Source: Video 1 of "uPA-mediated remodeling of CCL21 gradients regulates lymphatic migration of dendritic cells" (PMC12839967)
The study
The authors examine how dendritic cells travel from mouse skin through lymphatic vessels to draining lymph nodes, and the role of the chemokine CCL21, in uninflamed skin and in skin inflamed by a contact hypersensitivity response (oxazolone).

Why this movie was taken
It is listed as the uninflamed control of a pair; the other movie shows inflamed ear skin. Intravital microscopy of the ear skin of an anaesthetised Prox1-mOrange x CD11c-YFP mouse. Red: Prox1-mOrange, lymphatic vessels. Green: CD11c-YFP, dendritic cells. Single panel, made from 3D reconstructions of z-stacks, about 30 s between frames; the printed clock runs from 0:00:00 to 1:05:08 (h:min:s). The printed scale bar is 100 µm. Unsure: the caption for this file gives a 50 µm bar and a 20x objective, while the inflamed movie's caption gives 100 µm and 10x, so the two files may be swapped and the condition is not certain.

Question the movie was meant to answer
Where are the dendritic cells relative to the lymphatic vessels, and how, if at all, do they move over about an hour?

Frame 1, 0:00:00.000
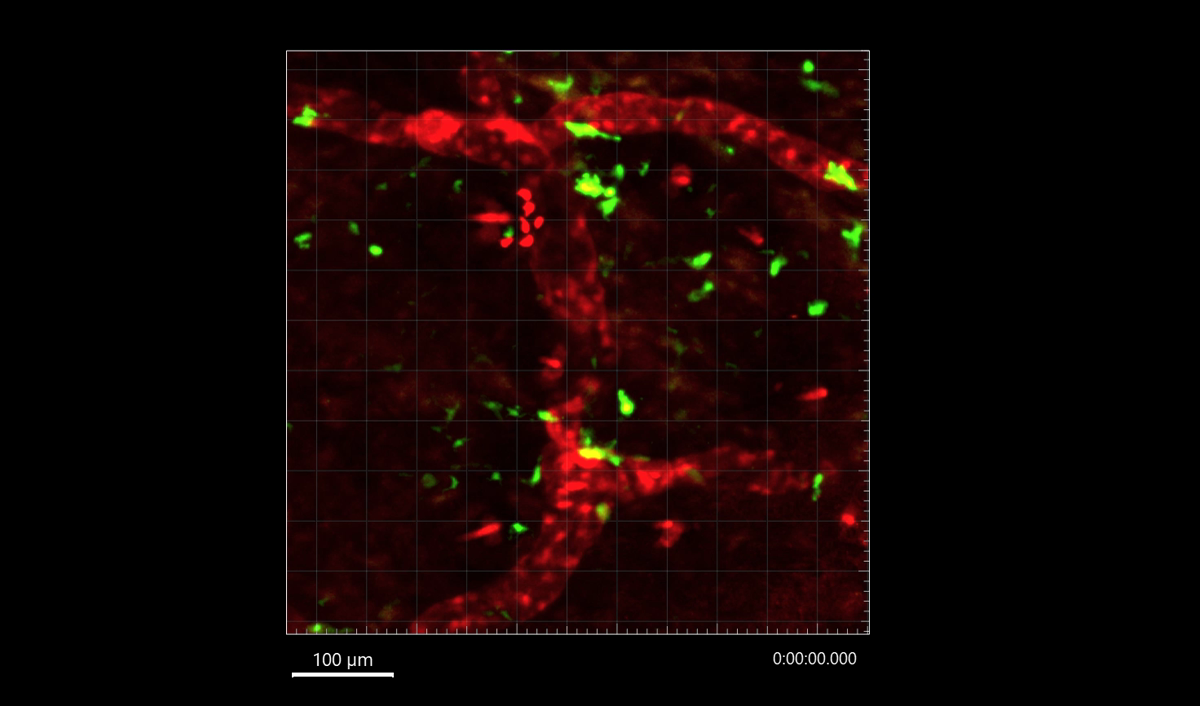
Skin dendritic cells collect antigen in the dermis, and some leave through lymphatic capillaries for the draining node. In other work, lymphatic endothelium secretes CCL21, which binds matrix around the vessel and guides CCR7-bearing dendritic cells to it. They squeeze between endothelial cells, then crawl along the lumen until flow in the larger collecting vessels carries them away. The movie asks how much of this traffic occurs in an hour, nominally in resting skin, though the inflamed file may have been swapped in.

Prox1-mOrange shows lymphatic endothelium forming a branched network of tubes, roughly 50 µm wide by the printed bar, with bright spots in the wall that are probably endothelial nuclei or cell bodies. The isolated mOrange-bright bodies between vessels are of uncertain identity.

CD11c-YFP cells, mostly dendritic cells but possibly some macrophages, are scattered mainly through the interstitium. Many are compact or short and elongated, a few have protrusions, and several crowd beside the upper branch point. Others overlap a vessel, including at the lower junction and along the upper branch, but this projected view cannot separate cells inside the lumen from those above or below it. Elongation hints at polarity; whether any cell is migrating needs later frames.

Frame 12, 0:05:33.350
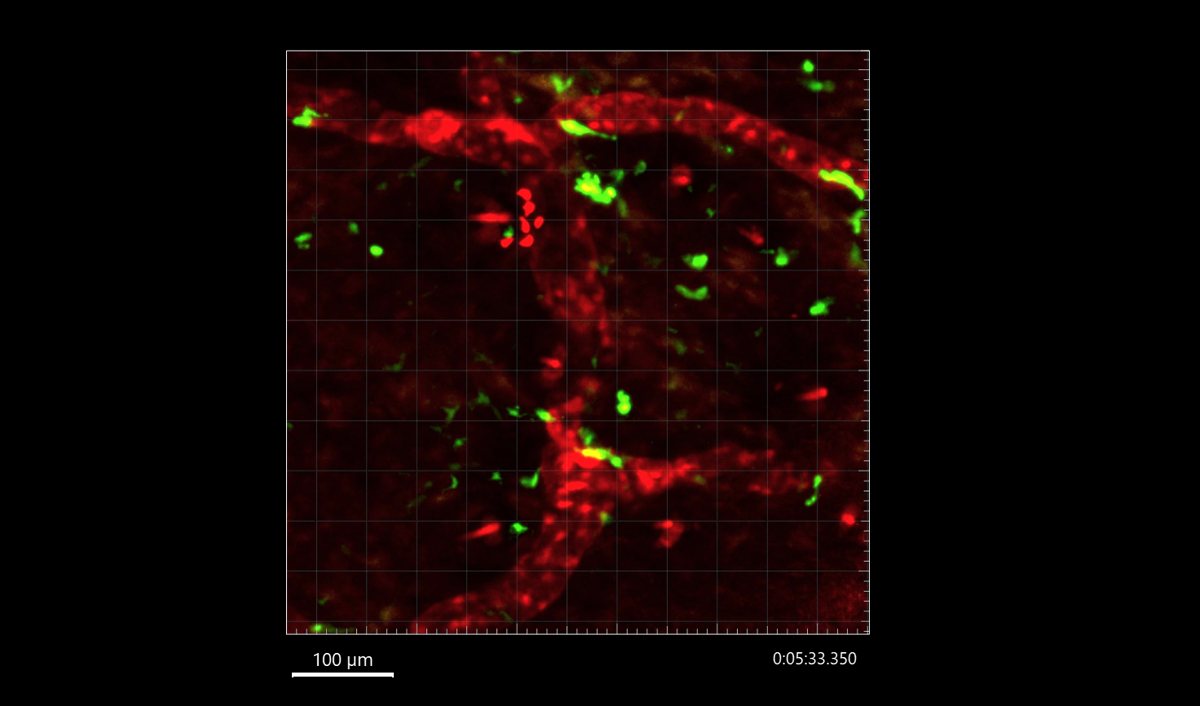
The CD11c-YFP cells are actively remodelling and, in a few cases, creeping, but most have stayed in place over five and a half minutes. The mOrange vessel network holds still, so these changes are the cells' own rather than tissue drift.

The cell overlapping the far end of the upper vessel draws in its ragged side processes and stretches along the vessel axis, its centre shifting only about 5 µm. The elongated cell near the branch point slides about 9 µm along the wall by the printed bar. Such alignment fits guidance by the wall or confinement in the lumen, though the projection cannot decide which. A third overlapping cell, at the edge of the lower branch, briefly pushes a short process along the wall.

In the interstitium, one cell shifts roughly 8 µm while rounding up; well away from it, beside a cell that stays put, another bends into a crescent. Beside the branch point, the lower lobe of the cell cluster pulls up into the main mass. This is probably actin-driven probing and retraction; net speeds of only 1–2 µm/min show no general flow toward the vessels, and no entry is clear.

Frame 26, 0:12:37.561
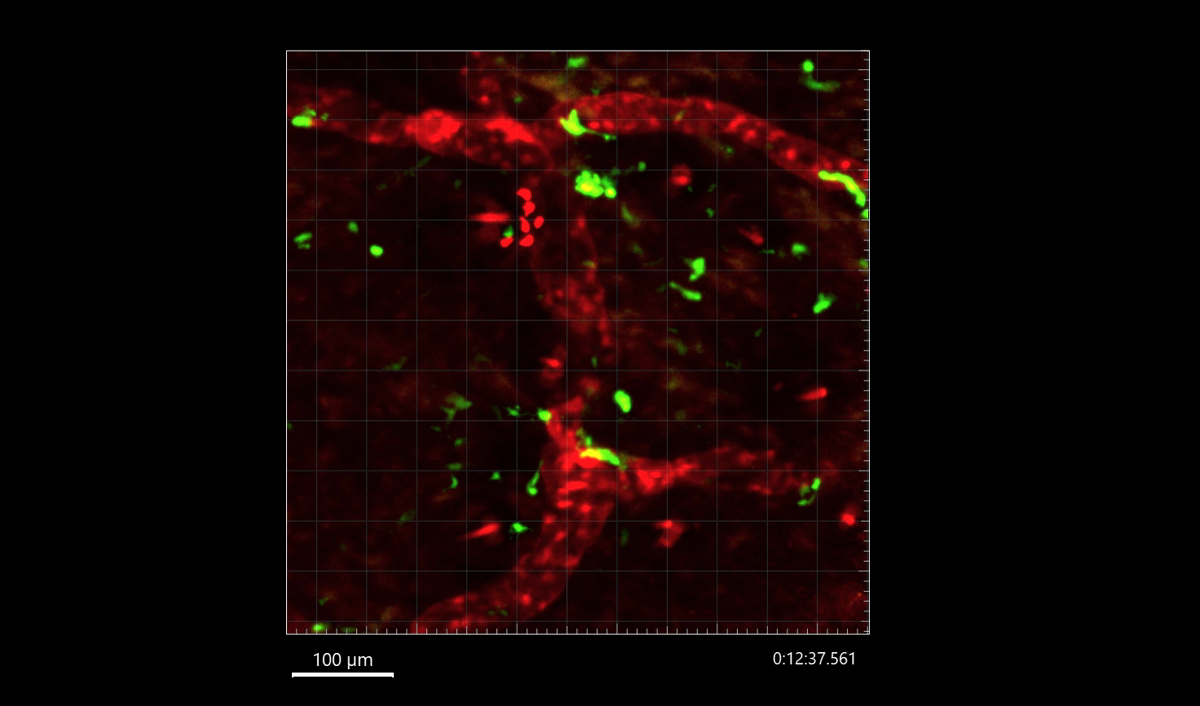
A few CD11c-YFP cells now clearly migrate, but in different directions, while most still only change shape. The mOrange vessels stay fixed. One interstitial cell dims and spreads, shifts about 20 µm roughly toward the far upper vessel, then rounds up again, which suggests a protrude-then-contract crawl. Another, just outside the upper vessel near the branch point, appears to travel about 25 µm away from it. The cell at the edge of the lower branch polarises outward, loses contact with the wall near 0:09 and moves about 25 µm into the interstitium, dimming as it probably goes deeper. These net speeds of about 3–4 µm/min exceed my earlier 1–2. Departure from two vessels suggests local searching more than a shared pull toward lymphatics, though CCL21 could still bias individual cells.

The crescent-shaped cell straightens and extends a thin process toward the connecting vessel, as its neighbour puts out a lobe toward it; contact is not resolved.

At the vessels, the far-end cell smooths, and its leading end begins to reach past the lower wall. The branch-point cell stops sliding and raises a new protrusion across the vessel, while the lower-junction cell barely changes. No entry is demonstrable.

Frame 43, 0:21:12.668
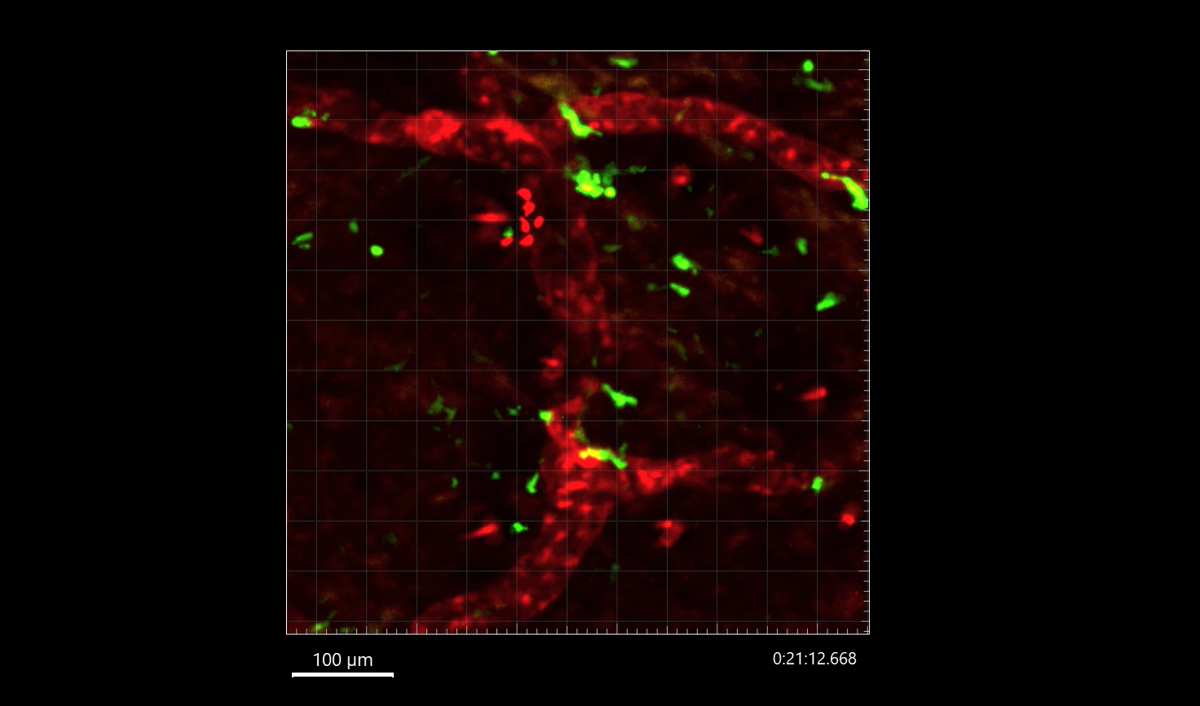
The CD11c-YFP cells keep alternating between pausing, protruding and moving, each on its own schedule. The interstitial cell beside the former crescent holds still for about four minutes, pushes out a lobe toward the vessel connecting the two junctions, then shifts its body about 14 µm that way, leaving a small remnant behind. This looks like actin-driven protrusion followed by actomyosin contraction. Near the lower junction, a compact cell unfolds into a branched shape with one arm toward the lymphatic. That could reflect sensing of CCL21, but one arm does not establish a gradient response.

At the far end of the upper vessel, the elongated cell shifts its bulk obliquely across the lower wall while its rear thins to a tail, its first clear polarised advance. About a third of its visible body now lies past the wall, which favours a cell crawling over or under the vessel rather than along its lumen. The branch-point cell stretches obliquely across the wall without leaving, and the lower-junction cell stays anchored. The cell that left the lower branch keeps going, another 35 µm or so. Beyond the upper vessel, a cell appears to travel about 45 µm roughly parallel to it. Many rounded cells remain stationary, and entry is still unproven.

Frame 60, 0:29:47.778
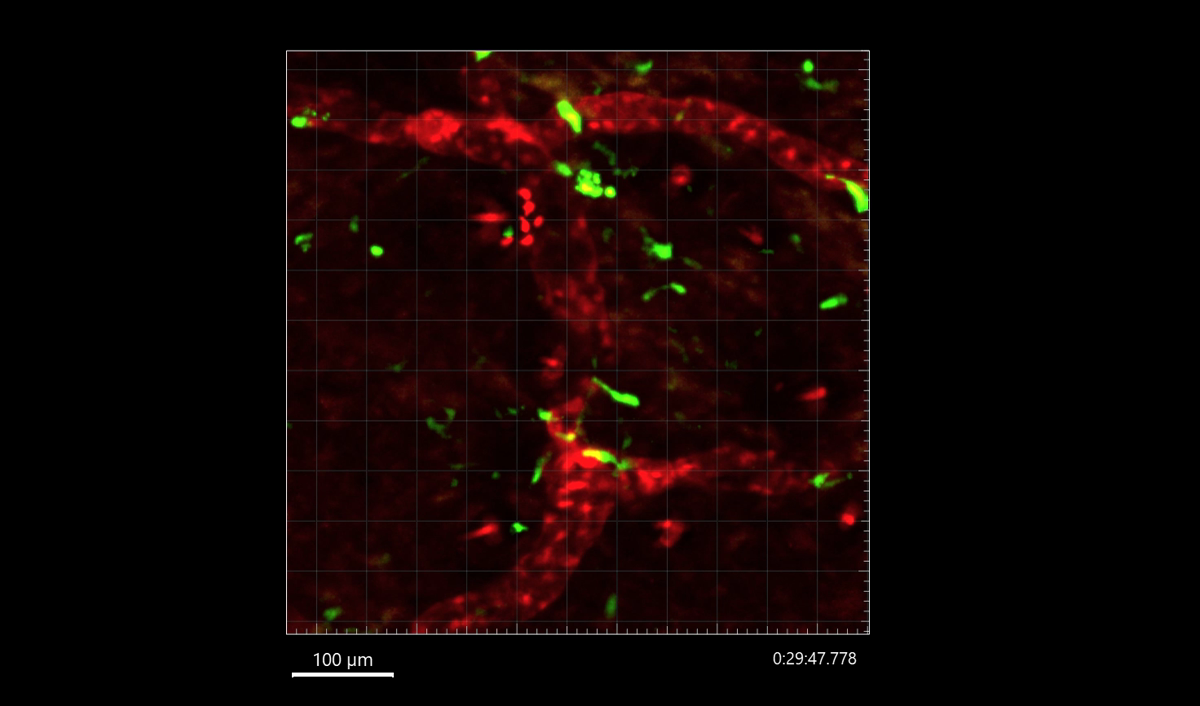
The CD11c-YFP cells still move individually, but two interstitial cells now reach toward the vessel connecting the junctions. The cell that last advanced that way pauses, sends a thin process toward the upper junction, then draws its body up behind it. It gains about 24 µm by the printed bar, supporting the protrude-then-contract crawl. Its neighbour's body barely moves, but a thin bridge appears between it and a dim lobe on its vessel side, probably its own leading process.

Just above the lower junction, a dim cell beside the narrow neck of the vessel moves onto it, becoming compact and brighter within the mOrange outline. Overlap alone cannot say whether it lies in, over or under the neck. Nearby, the branched cell simplifies into a spindle and lengthens its arm to the lymphatic edge. Its body does not follow, so this could be sensing or anchorage as much as the start of entry.

The branch-point cell pulls in its tail and compacts at the wall, while the far-end cell inches further past the lower wall, its tail still on the vessel. The cell that left the lower branch travels about 35 µm more away from it, arguing against a uniform CCL21 pull. Entry remains unproven.

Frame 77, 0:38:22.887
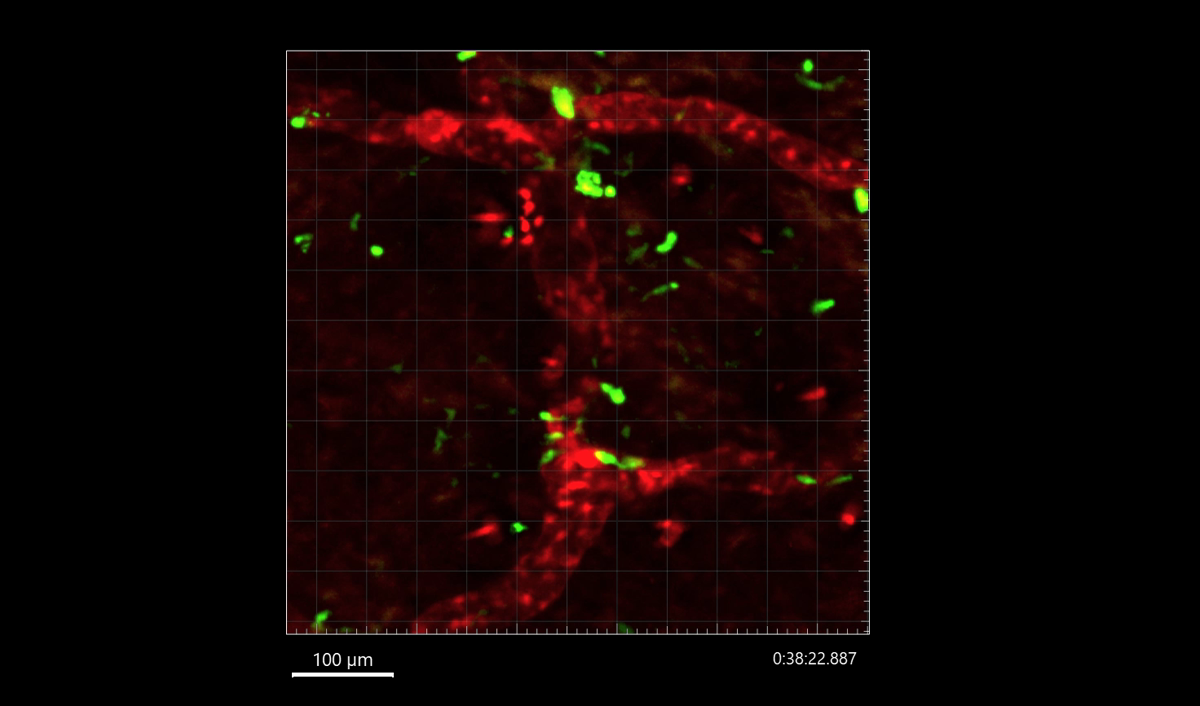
The CD11c-YFP cells repolarise easily, so one reaching process does not predict where a cell will go. The interstitial cell that had crawled toward the connecting vessel becomes multipolar, extends a new protrusion away from that vessel and contracts into it, moving only about 10 µm. A dimmer body parts from its rear and holds together on its own, so it is more likely a second cell than a shed tail. The first cell's neighbour thickens its bridge as the two lobes merge into a spindle, supporting one continuous cell.

The cell touching the lymphatic near the lower junction shortens from both ends; its body gains under 10 µm, so the arm was more likely probing. On the opposite side, a spindle-shaped cell moves about 16 µm to the vessel wall, a better candidate for local attraction. The cell on the neck reaches across it and shifts about 13 µm to its other edge.

The far-end cell absorbs its tail and now lies largely past the vessel's lower wall, while the branch-point cell shifts outward by about 14 µm. The lower-junction cell, until now anchored, slides roughly 10 µm along the lower branch as two lobes. The cell that left the lower branch, and another beyond the upper vessel that doubles back, both leave view.

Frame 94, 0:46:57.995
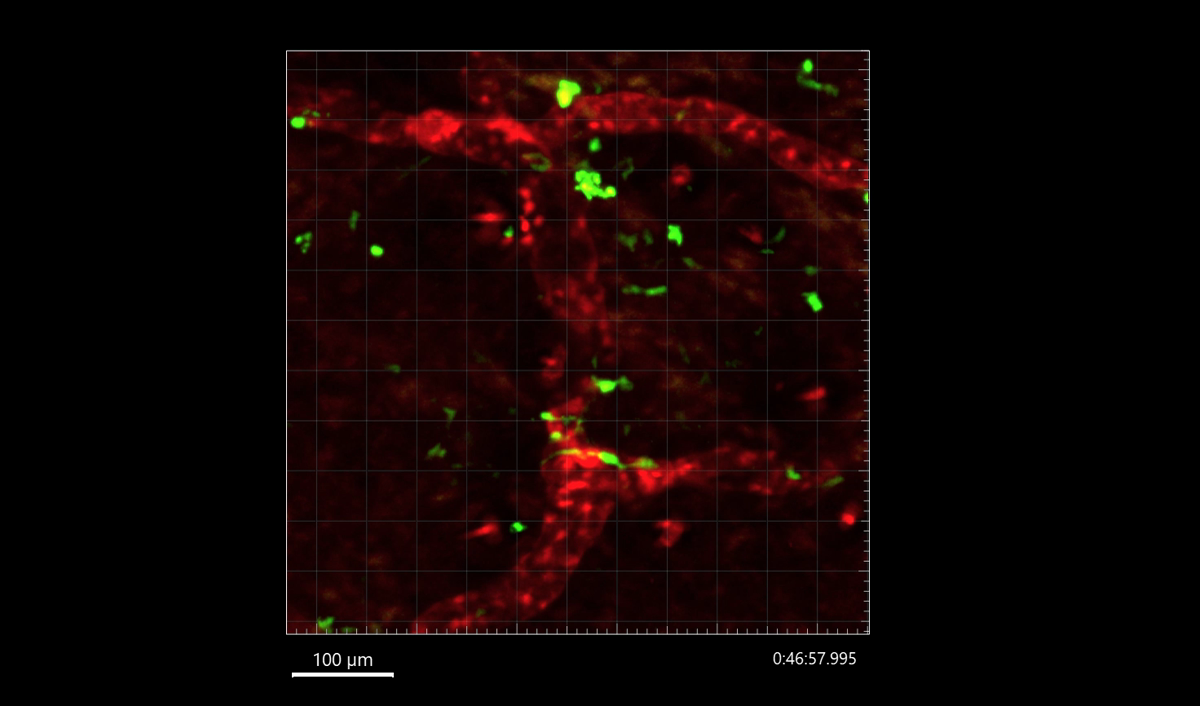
The CD11c-YFP cells are now most active at the vessels, yet still share no direction. At the lower junction, the spindle that had reached the wall pours its body across the vessel's edge. Between about 0:40 and 0:46 its YFP disappears from outside the wall while a matching amount appears inside the mOrange outline, stretched along the wall toward the two-lobed cell and trailing a thin tail outside. The two-lobed cell loses too little YFP to be the source, so the spindle itself has moved. This is the best entry candidate so far, but projection cannot exclude a cell sliding over or under the vessel.

Along the lower branch, one cell creeps about 14 µm toward the junction while the outer lobe of the two-lobed cell shifts about 10 µm away. Opposite paths favour active crawling over carriage by lymph flow. The far-end cell, already past the wall, moves almost out of view, while the branch-point cell shifts another 10 µm outward, away from the vessel.

In the interstitium, the multipolar cell forks and moves on, away from the connecting vessel; the dimmer cell it parted from stays behind. Its neighbour extends toward that vessel and draws in its rear. The cell near the lower junction brings its body about 10 µm closer, so its earlier probing may have preceded an approach.

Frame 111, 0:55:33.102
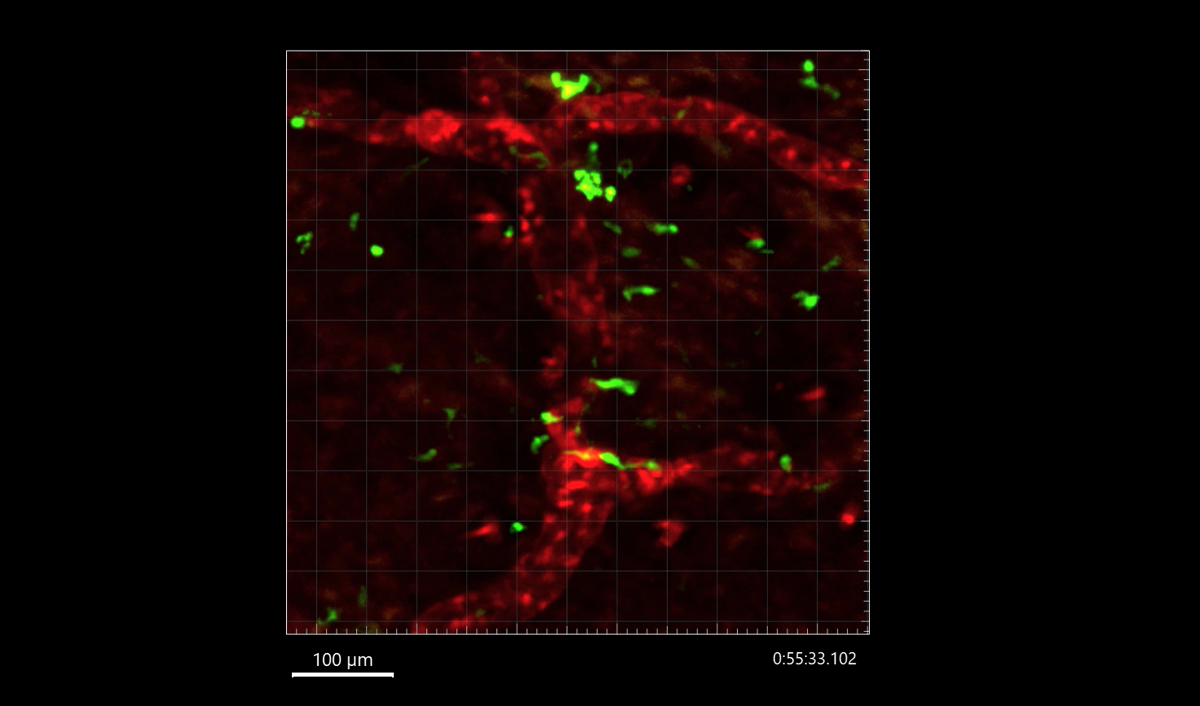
The spindle that crossed the edge at the lower junction pulls in its tail and stays. Its faint rear, left outside the wall, is drawn up within about five minutes, and the body thickens inside the mOrange outline against the two-lobed cell, as expected of a cell retracting its rear after moving forward. The entry candidate therefore stands, though its depth is unknown. Just above, the cell on the neck does the opposite: it completes a crossing that began on the far side and leaves by about 17 µm into the interstitium. That is a warning that overlap, even for half an hour, need not mean entry. The cell whose body had come closer shifts its bulk away again while its tip stays at the edge.

In the interstitium, two dim cells separate as they move roughly 20 µm, both partly toward the connecting vessel. The multipolar cell rounds up, then extends back toward it. Another travels about 25 µm to an isolated mOrange-bright body and pauses. A weak CCL21 bias is possible, but repeated reversals still favour local searching. The branch-point cell forks outward.

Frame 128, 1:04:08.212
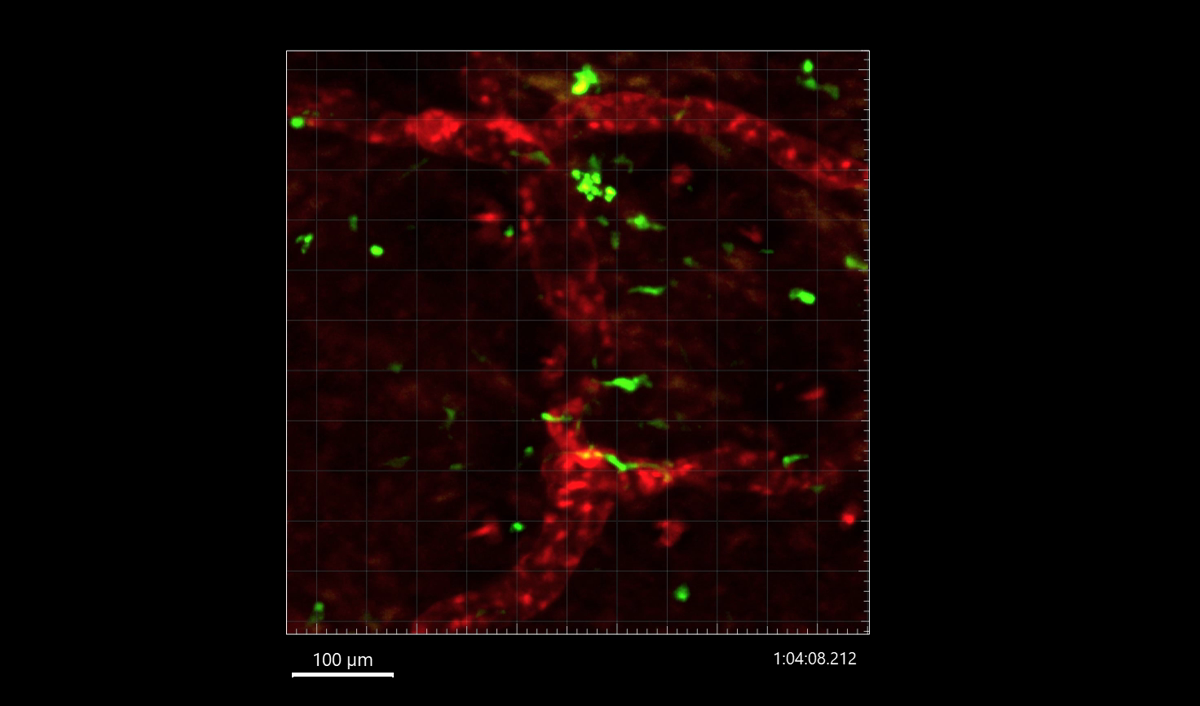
The CD11c-YFP cells end the hour as they began, searching individually, and none has demonstrably entered a lymphatic. Below the cluster, the formerly multipolar cell pushes a lobe toward the connecting vessel, fills it with its bulk and trails a thin rear, gaining about 25 µm. The two dim cells nearby also edge that way, and the cell paused at the isolated mOrange-bright body leaves in the same direction. Others move away, so a weak CCL21 bias remains possible but unproven.

The branch-point cell drops one arm of its fork and contracts toward the other, shifting about 16 µm beside the upper vessel, as expected if competing protrusions settle on one front. At the lower junction, the spindle that crossed the edge stays on the wall, and the two-lobed cell's outer lobe thins into a long process along the branch. They form a chain, probably two cells end to end. Just above, another sends a thin process across the wall, while the cell that crossed the neck retreats another 13 µm or so into the interstitium. The cell below the connecting vessel keeps shifting its bulk away. A cell brightening in place between the lower branches has probably risen into the imaged depth.

